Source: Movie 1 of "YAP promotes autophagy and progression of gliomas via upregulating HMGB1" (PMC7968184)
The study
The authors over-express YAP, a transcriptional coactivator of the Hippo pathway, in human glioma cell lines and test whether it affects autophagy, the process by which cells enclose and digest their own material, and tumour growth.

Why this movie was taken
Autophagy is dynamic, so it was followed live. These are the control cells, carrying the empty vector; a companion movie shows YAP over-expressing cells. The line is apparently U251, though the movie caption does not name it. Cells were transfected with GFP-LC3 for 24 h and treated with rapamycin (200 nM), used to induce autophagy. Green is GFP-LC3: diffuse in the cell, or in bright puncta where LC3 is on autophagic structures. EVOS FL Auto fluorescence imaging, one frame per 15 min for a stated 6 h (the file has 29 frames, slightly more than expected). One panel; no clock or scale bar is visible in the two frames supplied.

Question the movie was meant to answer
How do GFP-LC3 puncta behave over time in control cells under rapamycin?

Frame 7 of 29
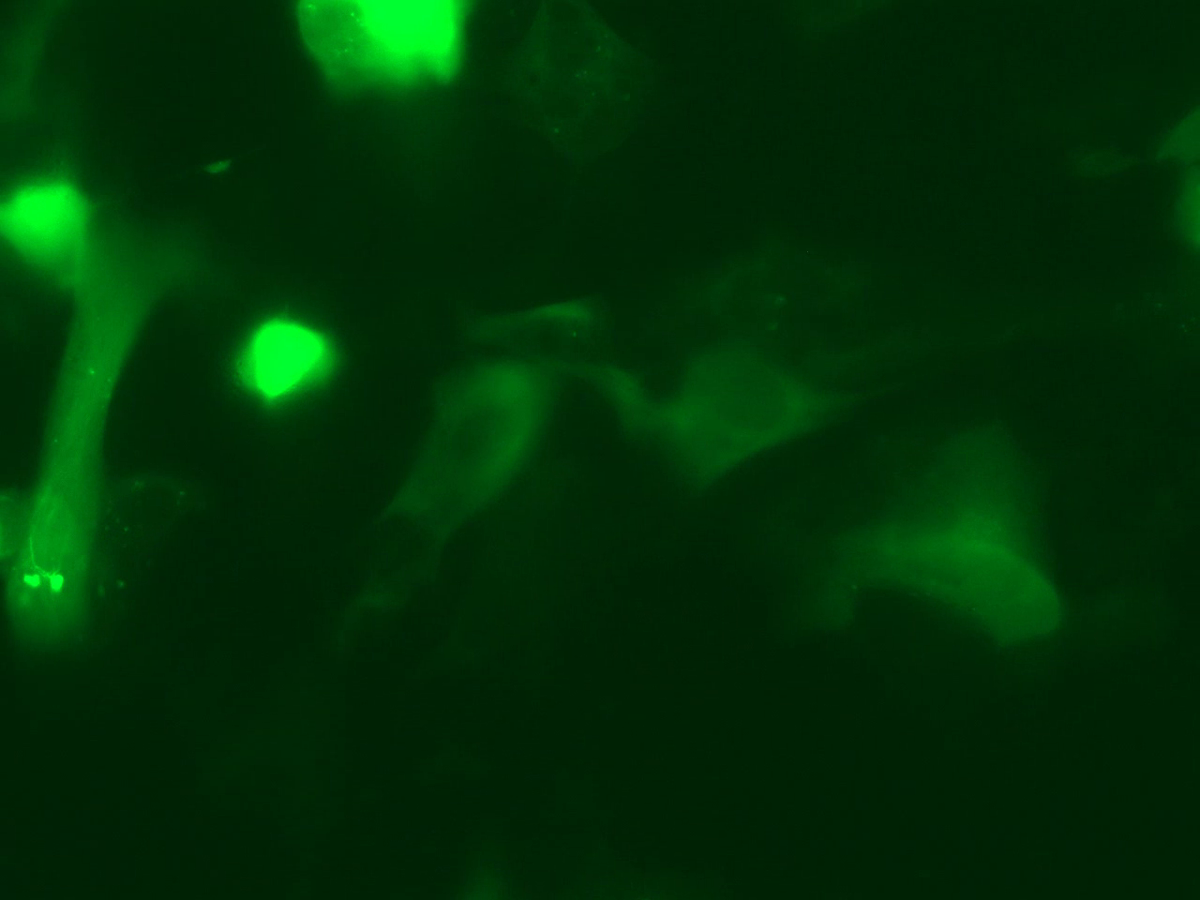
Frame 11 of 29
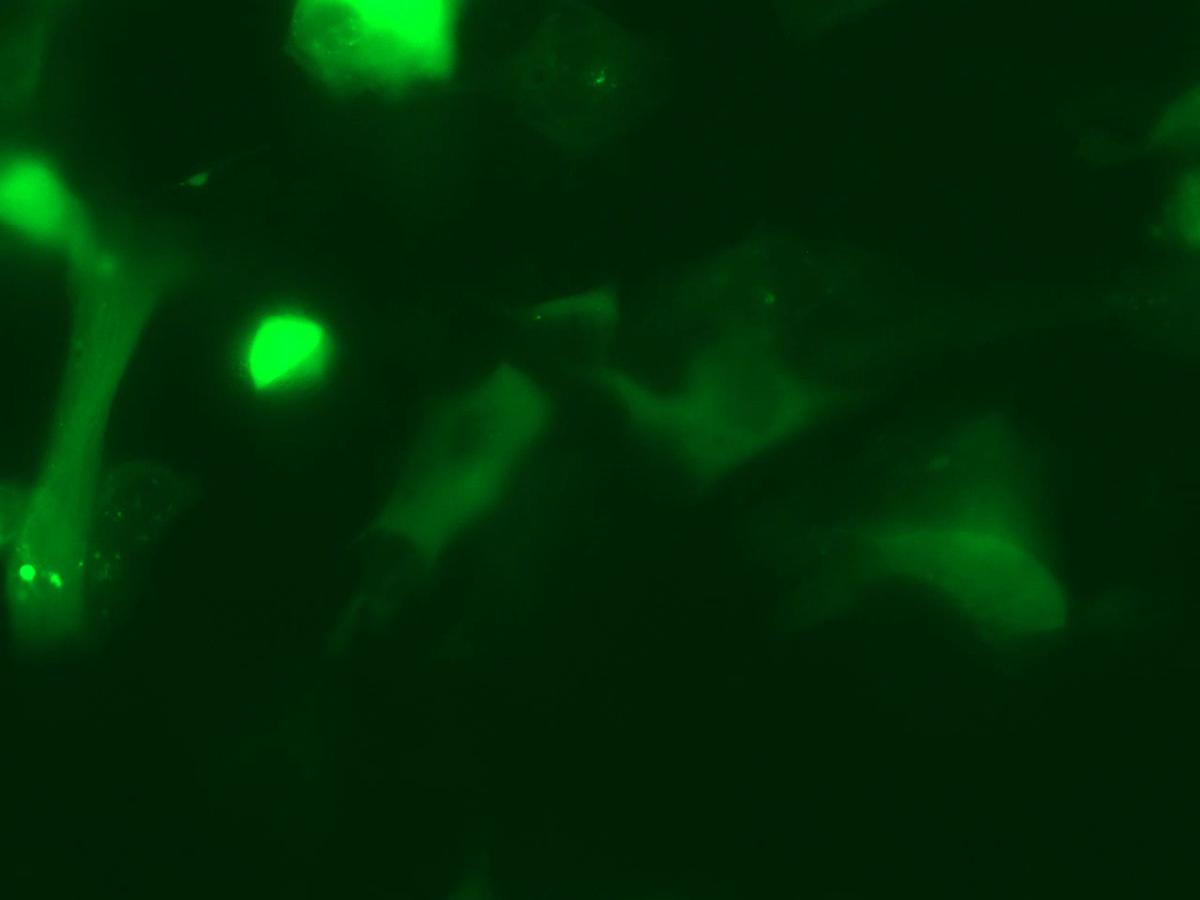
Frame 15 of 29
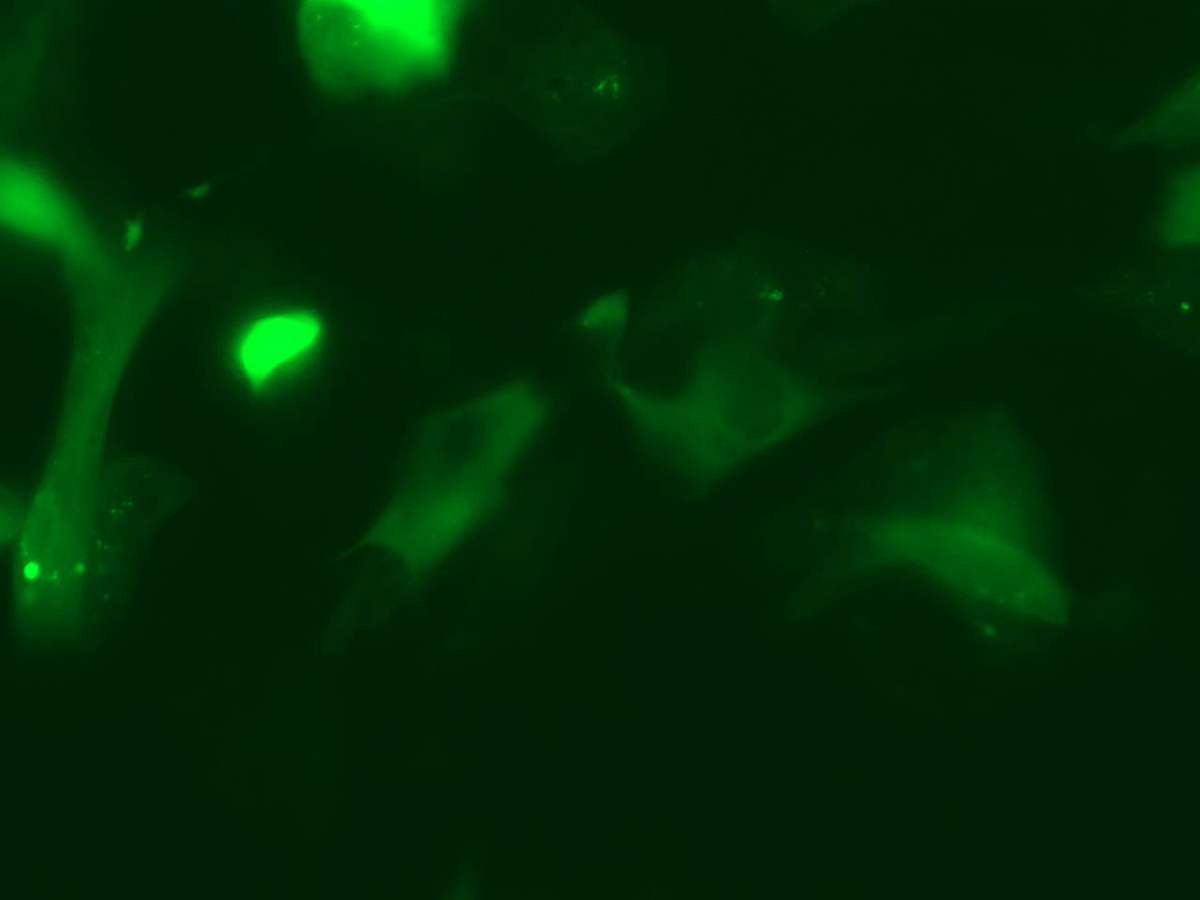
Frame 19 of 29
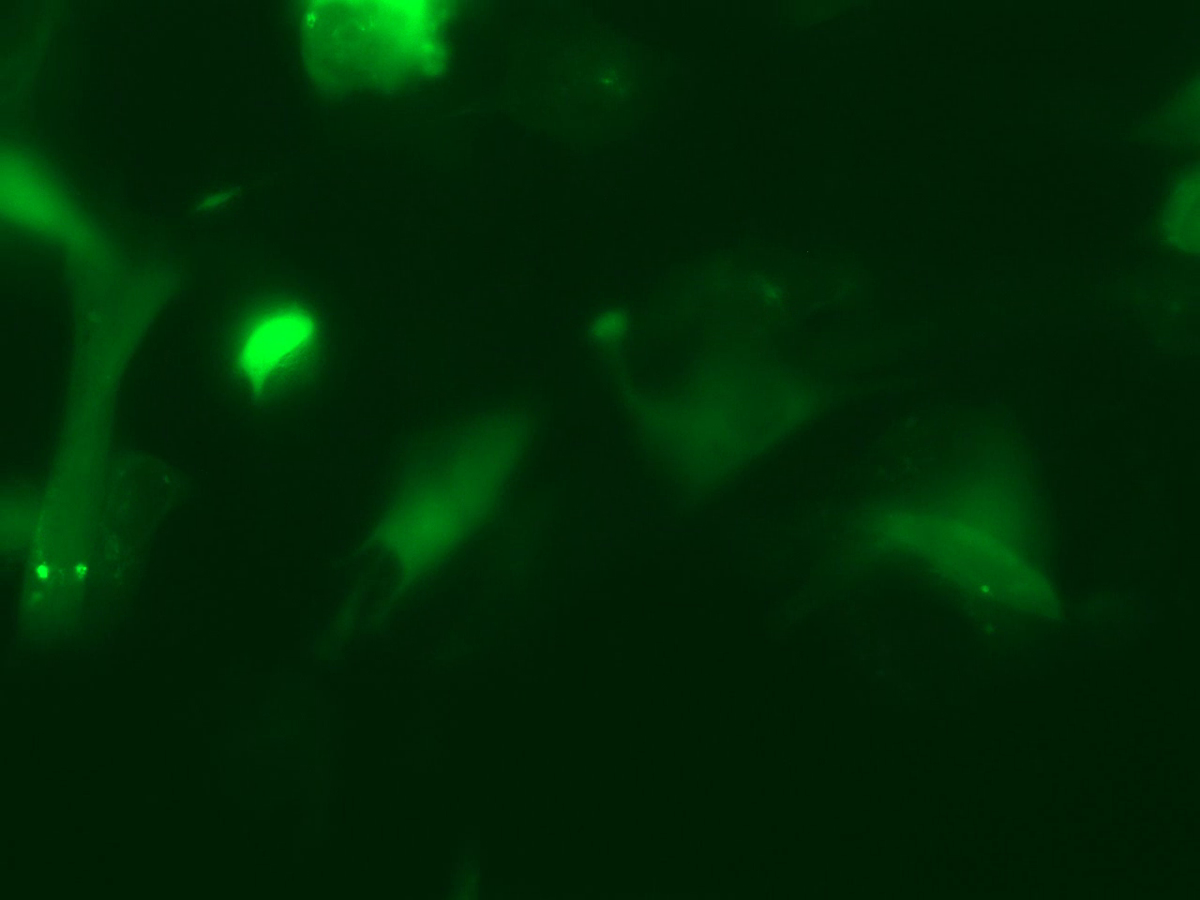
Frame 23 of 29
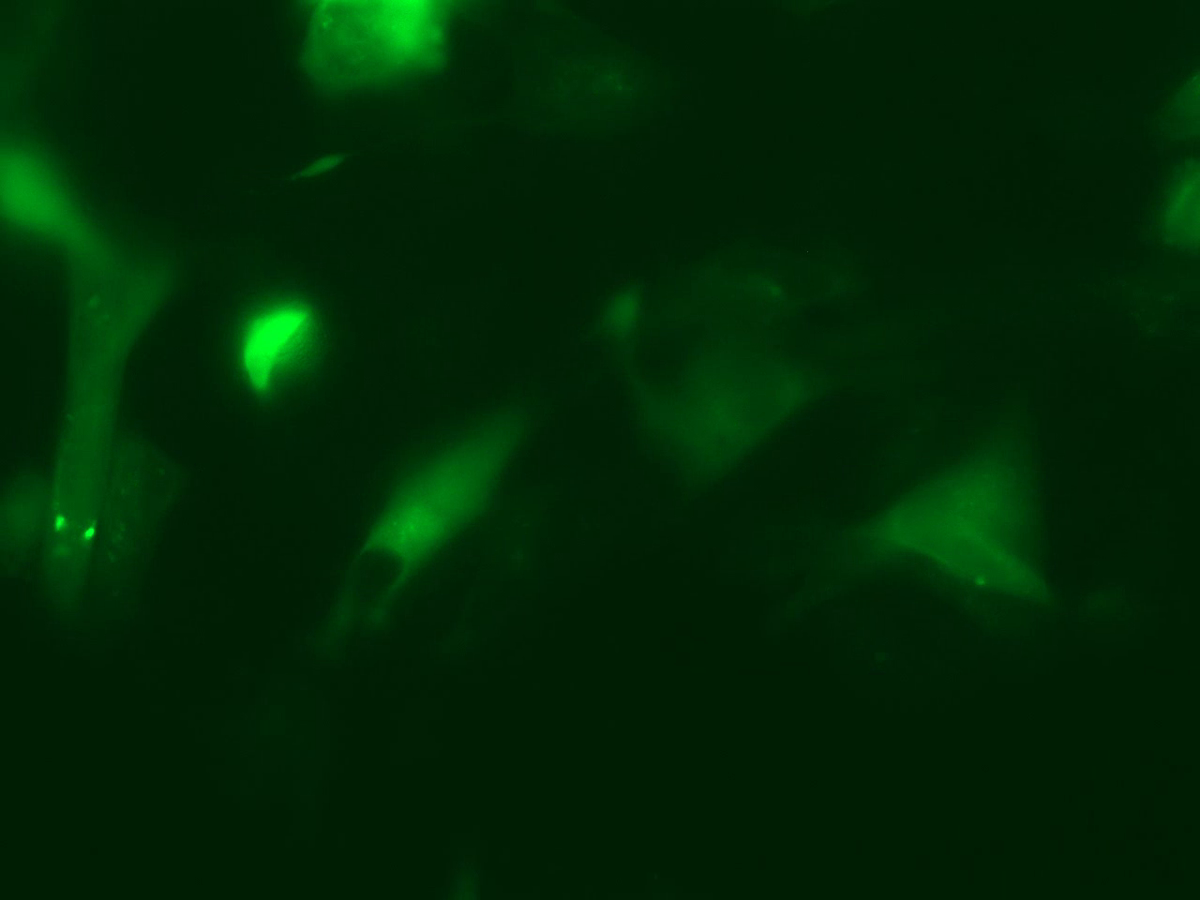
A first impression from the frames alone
Large GFP-LC3 bodies succeed one another: one shrinks while a partner enlarges, then a third replaces it. Frames: two bodies are joined by a thin curved thread around frame 7. The first-seen body dwindles to remnants by about frame 16 while the left body becomes dominant (frames 11 to 16). A third body grows from a small spot at the cell margin, and by frames 23 to 29 it outshines the left one. Known: LC3 can mark autophagosome membranes, LC3-positive endolysosomal compartments or p62-type aggregates. Inference: alternating dominance could mean material passes between connected compartments, or that condensates coarsen with the larger gaining at the smaller's expense. It could also be independent formation and clearance. Focal drift affects brightness but does not easily explain a replacement at a new position while a neighbouring body stays sharp.

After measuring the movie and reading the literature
Three large autophagy-marker bodies brighten and fade in turn
In one rapamycin-treated control glioma cell, three unusually large bodies carrying the autophagy marker LC3 brighten and fade at staggered times; the third does not grow at the expense of the first, and whether the bodies are vesicles or protein clumps could not be settled.

What the bodies are cannot be decided here: the needed markers and z-stacks do not exist, and a test for a hollow centre was positive in 1 of 3 bodies and a single frame, although it readily finds the rings of the companion movie. What follows concerns one cell and one sequence.

Rapamycin should drive cells to make LC3-coated autophagosomes that later fuse with lysosomes and lose their green signal. In one bright control cell, three bodies of roughly 2-4 um (scale by eye) take turns being the brightest. The first (R) is strongest in frames 6-8 and is specks by frame 18; its left partner (L) is large by frame 7, peaks near frame 14 and fades; a third (T) grows from the cell margin mainly in frames 14-20 and exceeds L from frame 22. T coexists with what remains of R and travels with the cell, so it is neither a displaced R nor part of the neighbour. Dimming of the cell is too small to explain R's tenfold loss.

The suggested exchange or coarsening is not supported for the group of three. Total signal drops from 58.8k to 27.1k. Under nine measurement settings R falls in frames 8-14, with T gaining at most 5k; L falls while T rises in frames 14-21; and T does not rise after frame 20 while L keeps falling. Coarsening would favour the larger body, and here it shrinks. The R-to-L step remains open: they are bridged in frames 6-12, but L is saturated.

Several measurements count against a tidy story. Focus moved: the flat neighbour loses sharpness during T's growth and sharpens in frame 22 when the bodies blur, so the two cells lie at different depths. Integrated signal is nearly unchanged across frame 22, which limits but does not remove this concern. T's signal before frame 14 depends on the background chosen.

In the companion YAP movie LC3 rings of similar size exist, and in the one pair measured one member fades as the other holds; one ring stays a ring throughout, so compaction is not general.

I read this as independent, staggered turnover, about 55% likely. The paper describes puncta formation and disappearance in general and shows this field in Fig. 2B without noting these bodies. Single compartments gaining and losing LC3 are known. This is one visible example, of low novelty.

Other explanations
1. Transfer R to L through the bridge (about 12%). For: contact f7-f12; R falls as L rises (R -23k, L +7k, f8-f14), L saturated. Against: most of L's rise (f6-f7) came before R fell. Not excluded; 1 pair.
2. GFP-LC3 or p62-type aggregates, forming and clearing independently (about 12%). For: bright cell, bodies solid in nearly all frames by the hollow test. Against: beads and threads, possible hollow R at f10, rings in the companion. No marker.
3. Depth change or cell retraction as the main cause (about 15%). For: early frames defocused, cell narrows, focus shift f15-f19, faint broad smudge at T's place f8-f9. Against: flux stable through f22; R is lost while neighbour sharpness rises (2.2 at f8 to 3.7 at f14).
4. Coarsening of condensates (about 3%). Against: f14-f21 the largest body shrinks while the smallest grows, in 9 of 9 measurement settings.
5. Transfer L to T (about 3%). For: f14-f20, L -10k and T +16k; a faint curved line between them in f21. Against: f20-f29, L -16k, T no gain.

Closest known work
Nearest opened: PMC11731705 (passages): time-lapse of individual vacuoles that gain and lose LC3, some several times. Same: each compartment has its own gain and loss of LC3. Differs: macrophages with mycobacteria. Left as new: only one more example, in a rapamycin-treated glioma cell, with three large bodies in succession.
PMC6697732 (passages): enlarged LC3/LAMP1-positive autolysosomes and tubulation in starved NRK cells, WHAMM knockout. Same: large LC3 bodies. Differs: no succession in the passages read.
PMC5813257 (passages): GFP-LC3 on macropinosomes and entotic vacuoles. Same: large LC3-coated vacuoles. Differs: stimuli; no partner bodies.
Not opened (search openings only): PMC8732932, PMC3171170, PMC6625982, PMC11611905, PMC13270050.

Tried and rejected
Conserved exchange among all three; coarsening; bleaching; T as displaced R; T as a punctum of the flat neighbour. Peak brightness rejected because of saturation. Censored fits are unreliable in blurred frames (T f22 31k). First ring score was a poor test, replaced by a hole-filling test, which did not support hollow T or L. T flux before f14 rejected as background-dependent. Companion pair: top 8.8k to 5.4k, bottom 9.7k to 10.5k from f10 to f14, loss exceeds gain, with up to 10 saturated pixels in the bottom body. An automatic search for large bodies gave mixed hits (cell edges, debris, losses in f27-f28), so I give no frequency per cell.

